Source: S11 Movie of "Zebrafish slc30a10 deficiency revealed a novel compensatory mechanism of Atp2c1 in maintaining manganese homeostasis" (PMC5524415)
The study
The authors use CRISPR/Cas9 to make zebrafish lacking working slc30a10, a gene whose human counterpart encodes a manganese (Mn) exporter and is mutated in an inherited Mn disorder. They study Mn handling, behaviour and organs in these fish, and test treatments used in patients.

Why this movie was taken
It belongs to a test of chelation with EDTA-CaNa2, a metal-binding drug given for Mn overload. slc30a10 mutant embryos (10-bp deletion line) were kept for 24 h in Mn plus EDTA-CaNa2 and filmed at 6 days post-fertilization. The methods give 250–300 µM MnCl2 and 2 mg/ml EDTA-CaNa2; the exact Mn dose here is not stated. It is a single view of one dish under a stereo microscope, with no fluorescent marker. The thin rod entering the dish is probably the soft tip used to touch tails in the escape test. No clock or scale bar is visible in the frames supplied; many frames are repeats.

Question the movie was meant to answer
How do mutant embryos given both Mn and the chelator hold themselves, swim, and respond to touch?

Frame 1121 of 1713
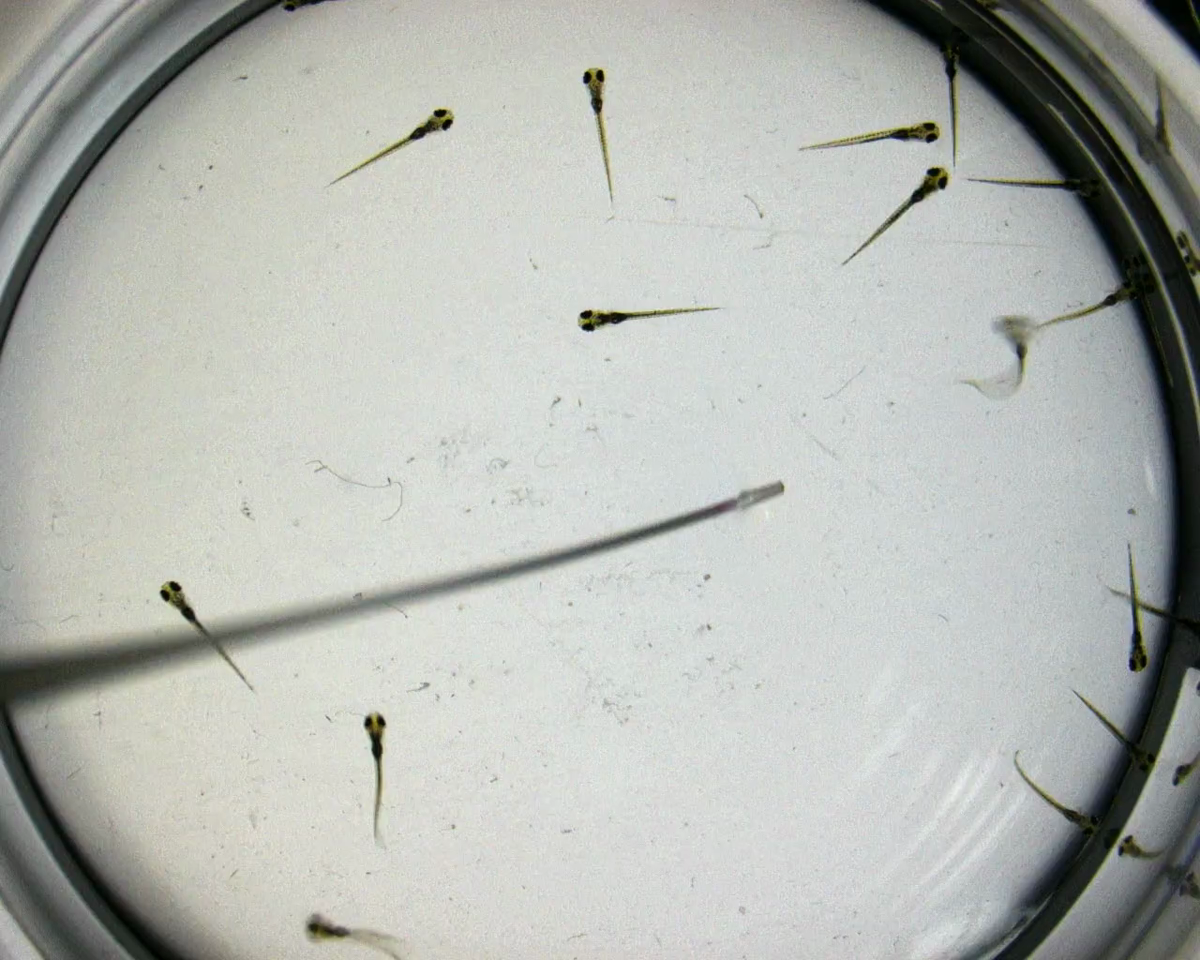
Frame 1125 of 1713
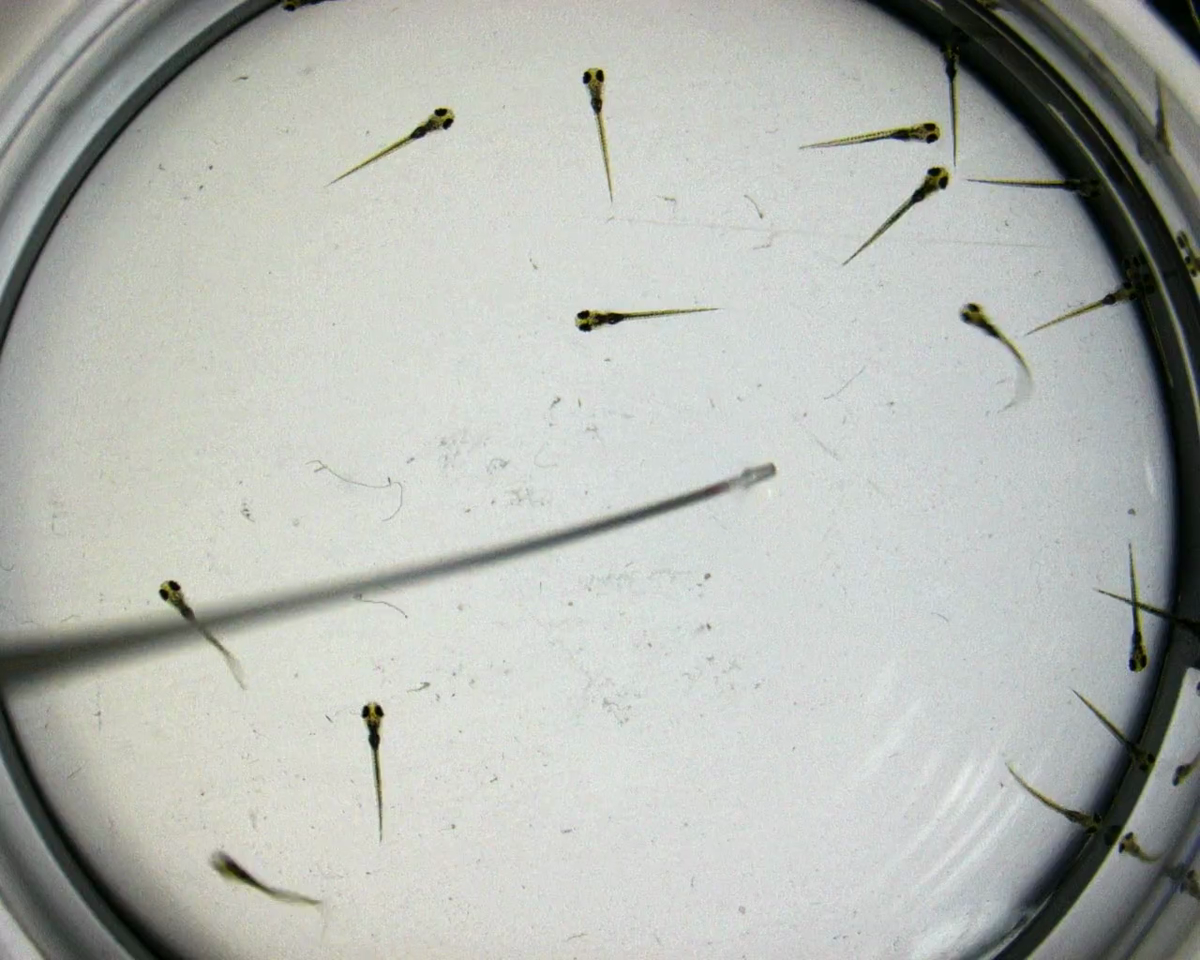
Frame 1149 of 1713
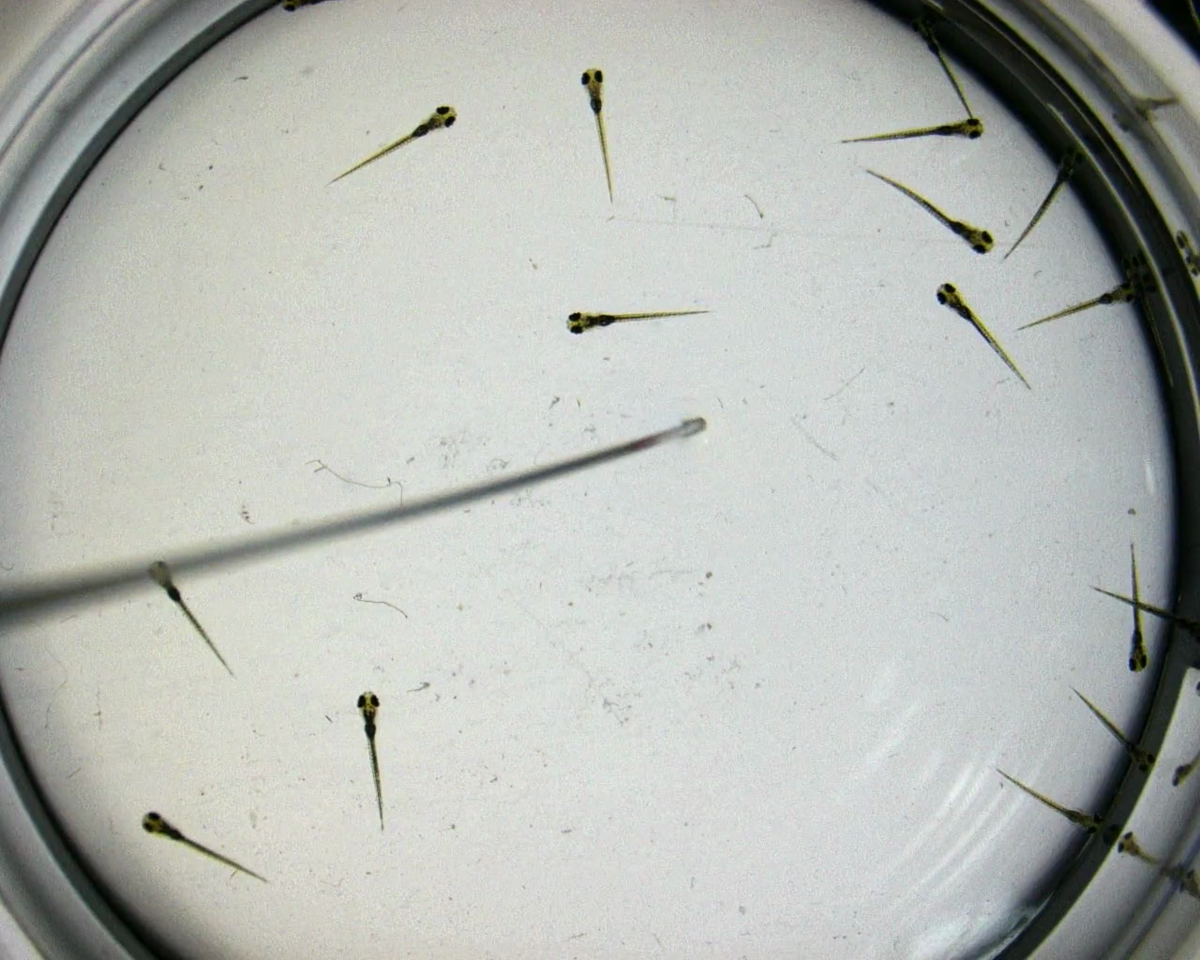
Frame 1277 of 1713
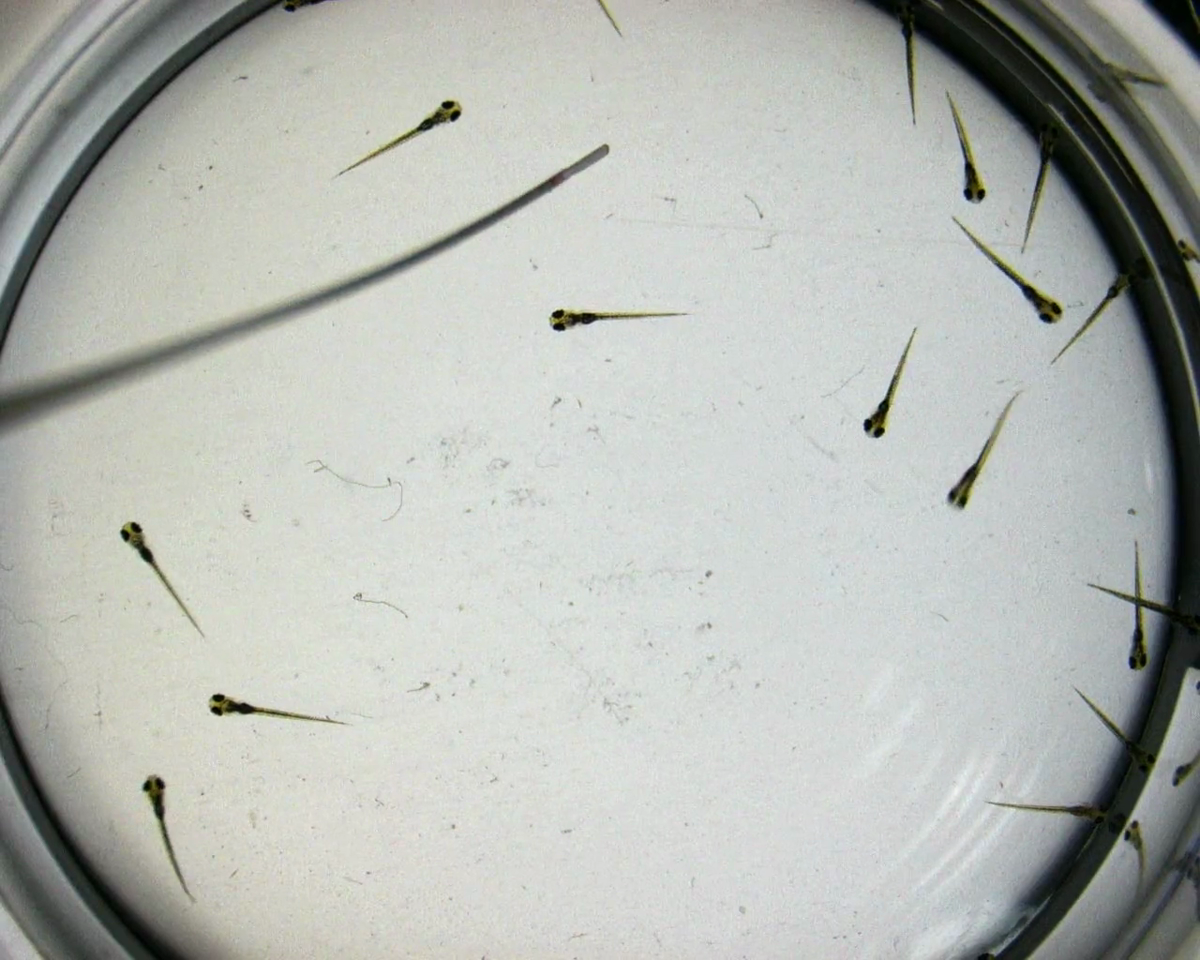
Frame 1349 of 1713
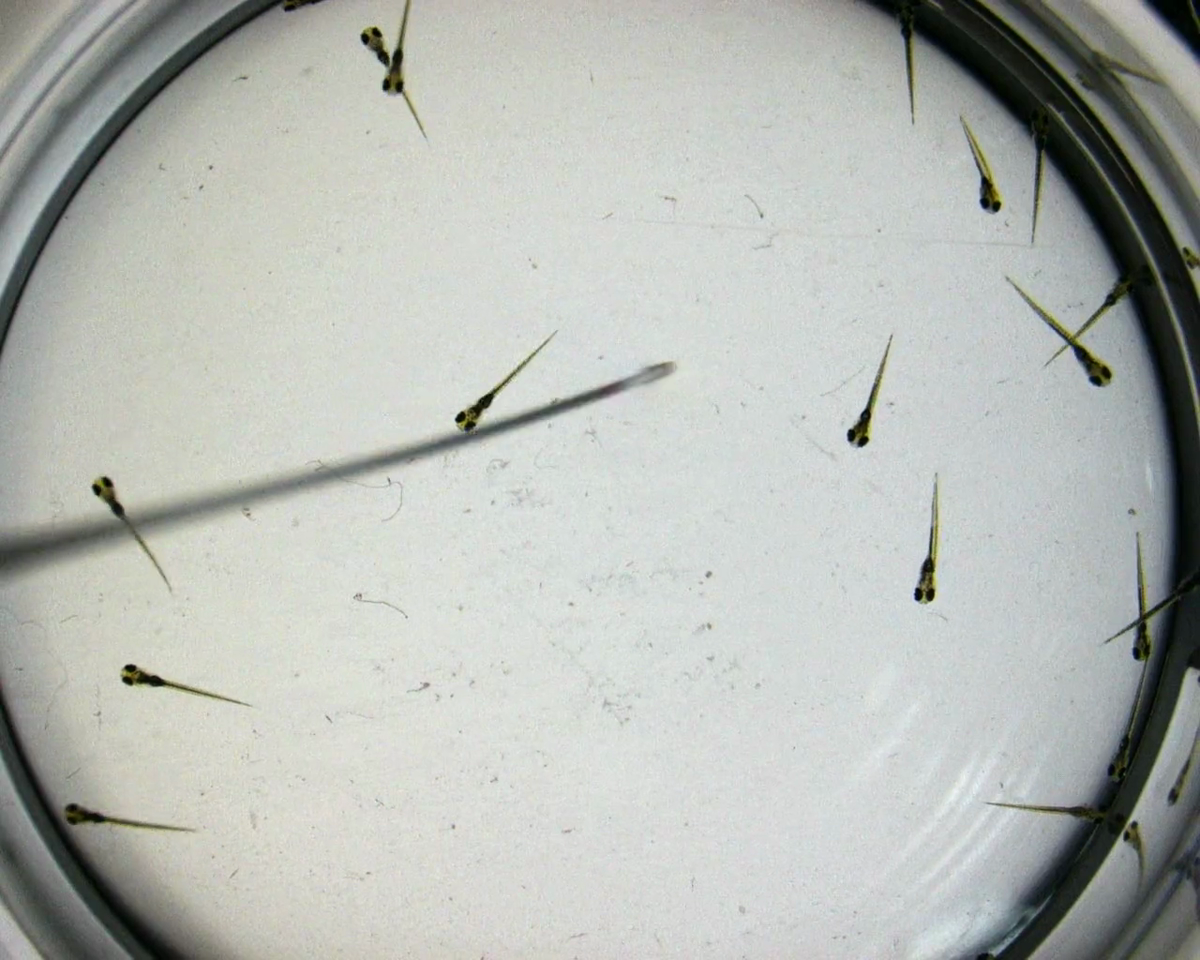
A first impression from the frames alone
Larvae are mechanically displaced before they escape, hinting at a raised touch threshold or long latency. Seen, from the earlier notes: one trunk is carried sideways about 0.15 body length over two views, and another bows by most of its width, before each fish leaves. Established: Mauthner-type touch escapes normally start within milliseconds to tens of milliseconds of an effective stimulus. Inference: visible passive displacement before the response could mean a residual sensory or motor deficit despite EDTA, milder than the companion Mn-only mutants that are mostly just pushed. A soft tip pressing slowly, and repeated frames with no clock, could produce the same picture in healthy fish. The bow at 1573 could already be the start of the bend.

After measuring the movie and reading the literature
Touched larva nudged before fleeing; no deficit shown
In one of three measured touches of manganese-plus-chelator larvae the fish was clearly shifted sideways just before it fled, but slow sampling, an uncontrolled hand-held tip and image bending at the water surface mean this does not show a dulled touch response.

Do mutants kept in manganese plus EDTA need a harder or longer touch before they flee? The decisive tests, equal force and high-speed latency in each genotype, cannot be run on these films, and the wild-type comparison available goes against the simplest dismissal. I therefore say only that a deficit is not shown.

Seen in S11. One of three measured touches gives a clear shift. Between 1066 and 1078 the tip meets the trunk and eyes and trunk move 15-16 px, 0.11-0.12 of body length. By 1084 the fish has swum off. In the second fish the trunk bows about 4 px and the head moves about 4 px, near 0.03 of body length. A third looks kinked and forked beside the tip at 772-787 with its eyes still, and straightens before 808.

Why this is weak evidence. The picture changes every six file frames. At the rate given by the S4 clock, which I assume for S11, a view is about 67 ms, longer than a whole C-start (established knowledge). The displaced fish leaves within two to three views of visible contact, so no long latency is shown. Long overlap without departure occurs in S11 (772-919), but also in wild type (S3, 550 to about 769) and untreated mutant (S4, 1511-1661); overlap in a top view is not contact. Surface distortion is the likely cause of bows with still eyes here and in S4. That is an inference; my background test of it failed.

Controls. One of two measured untreated mutants in S4 shifts 0.22 of body length before escaping, but much of this comes while a gap to the tip is still visible. It may be water drag or a turn, so it only loosely meets the first reader's refutation test. Against my reading, none of three measured wild-type touches (S3, S7) and none of two S12 mutant touches exceeds 0.05. Tips differ, and two of three S11 touches are equally small. The one Mn-only mutant in S10 is pushed repeatedly and stays in the views sampled.

Paper. Fig 4D plots about 85% normal locomotion with chelator against 15% without, and the S11 legend calls the escape normal. Incomplete rescue is thus already plotted; pre-escape displacement was not found in the passages read.

Conclusion: one real nudge, one slight bow, one apparent distortion; cause untested, most likely the stimulus and the imaging.

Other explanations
1) Residual raised threshold or long latency after Mn+EDTA, about 8%. For: Event A is a real push; Event C stays about 145 file frames beside or under the tip; the 5 wild-type or S12 touches show <=0.05 BL. Against: 2 of 3 S11 touches also show <=0.03 BL; A leaves promptly; comparable delays after overlap in S3 and S4.
2) Effect of the mutation itself, about 5%. For: one large shift each in S11 and S4, both mutants, none in 3 wild-type touches. Against: S12 mutants 0 of 2; other S4 touch shows eyes fixed; S4 shift partly precedes contact.
3) The S4 and part of the S11 shifts are the fish's own slow turns or the first escape bend, about 7% as the main cause; cannot be separated at this frame rate.
4) Refraction alone: good for Event C, possible for part of B, poor for A, where the head moves and no dimple is seen. It is a component of the best explanation, not the whole.

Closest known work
Nearest opened: PMC5524415 (source; keyword passages and figures): same fish and test, yes/no escape score restored by EDTA. Left over: only the size of the pre-escape shift in one fish, which supports no new claim.
PMC4213728 (opened, one abstract-level passage returned): Mn-treated wild-type larvae make fewer startle movements, restored by dopamine, with neuromast mechanotransduction defects. Same: Mn lowers evoked responses. Differs: no slc30a10 mutant, and no tip displacement in the passage read.
PMC9227717 (opened by keyword): slc39a14 mutants, Mn-induced locomotor impairment, Na2CaEDTA lowers Mn; no escape or startle passage returned.
PMC6449028 (opened by keyword): shocks or water pulses to the head of restrained larvae give a short-latency C-start that habituates. Differs: restrained, no Mn.
PMC12180146 (search abstract only): high-speed escape kinematics in dystrophic larvae, the kind of method needed.

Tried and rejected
Background-patch phase correlation as a refraction test: patches included tip or fish motion, unusable. First midline trace for Event B used a wrong axis (panel title offset); redone. First bow trace for Event C failed and its eye box caught a neighbouring fish; replaced by row-wise trunk centres. Latency in ms not given: contact depth is invisible, S11 has no clock, and S3, S7, S10 and S12 contain blended ghost views. The tip over a head at 1177 in S11 without escape was seen but not used, because contact is unsure. A second S3 touch (about 940-1000) was seen but not measured. The third S4 touch was too distorted to measure. The search for tactile thresholds in larvae returned mostly mammalian papers.

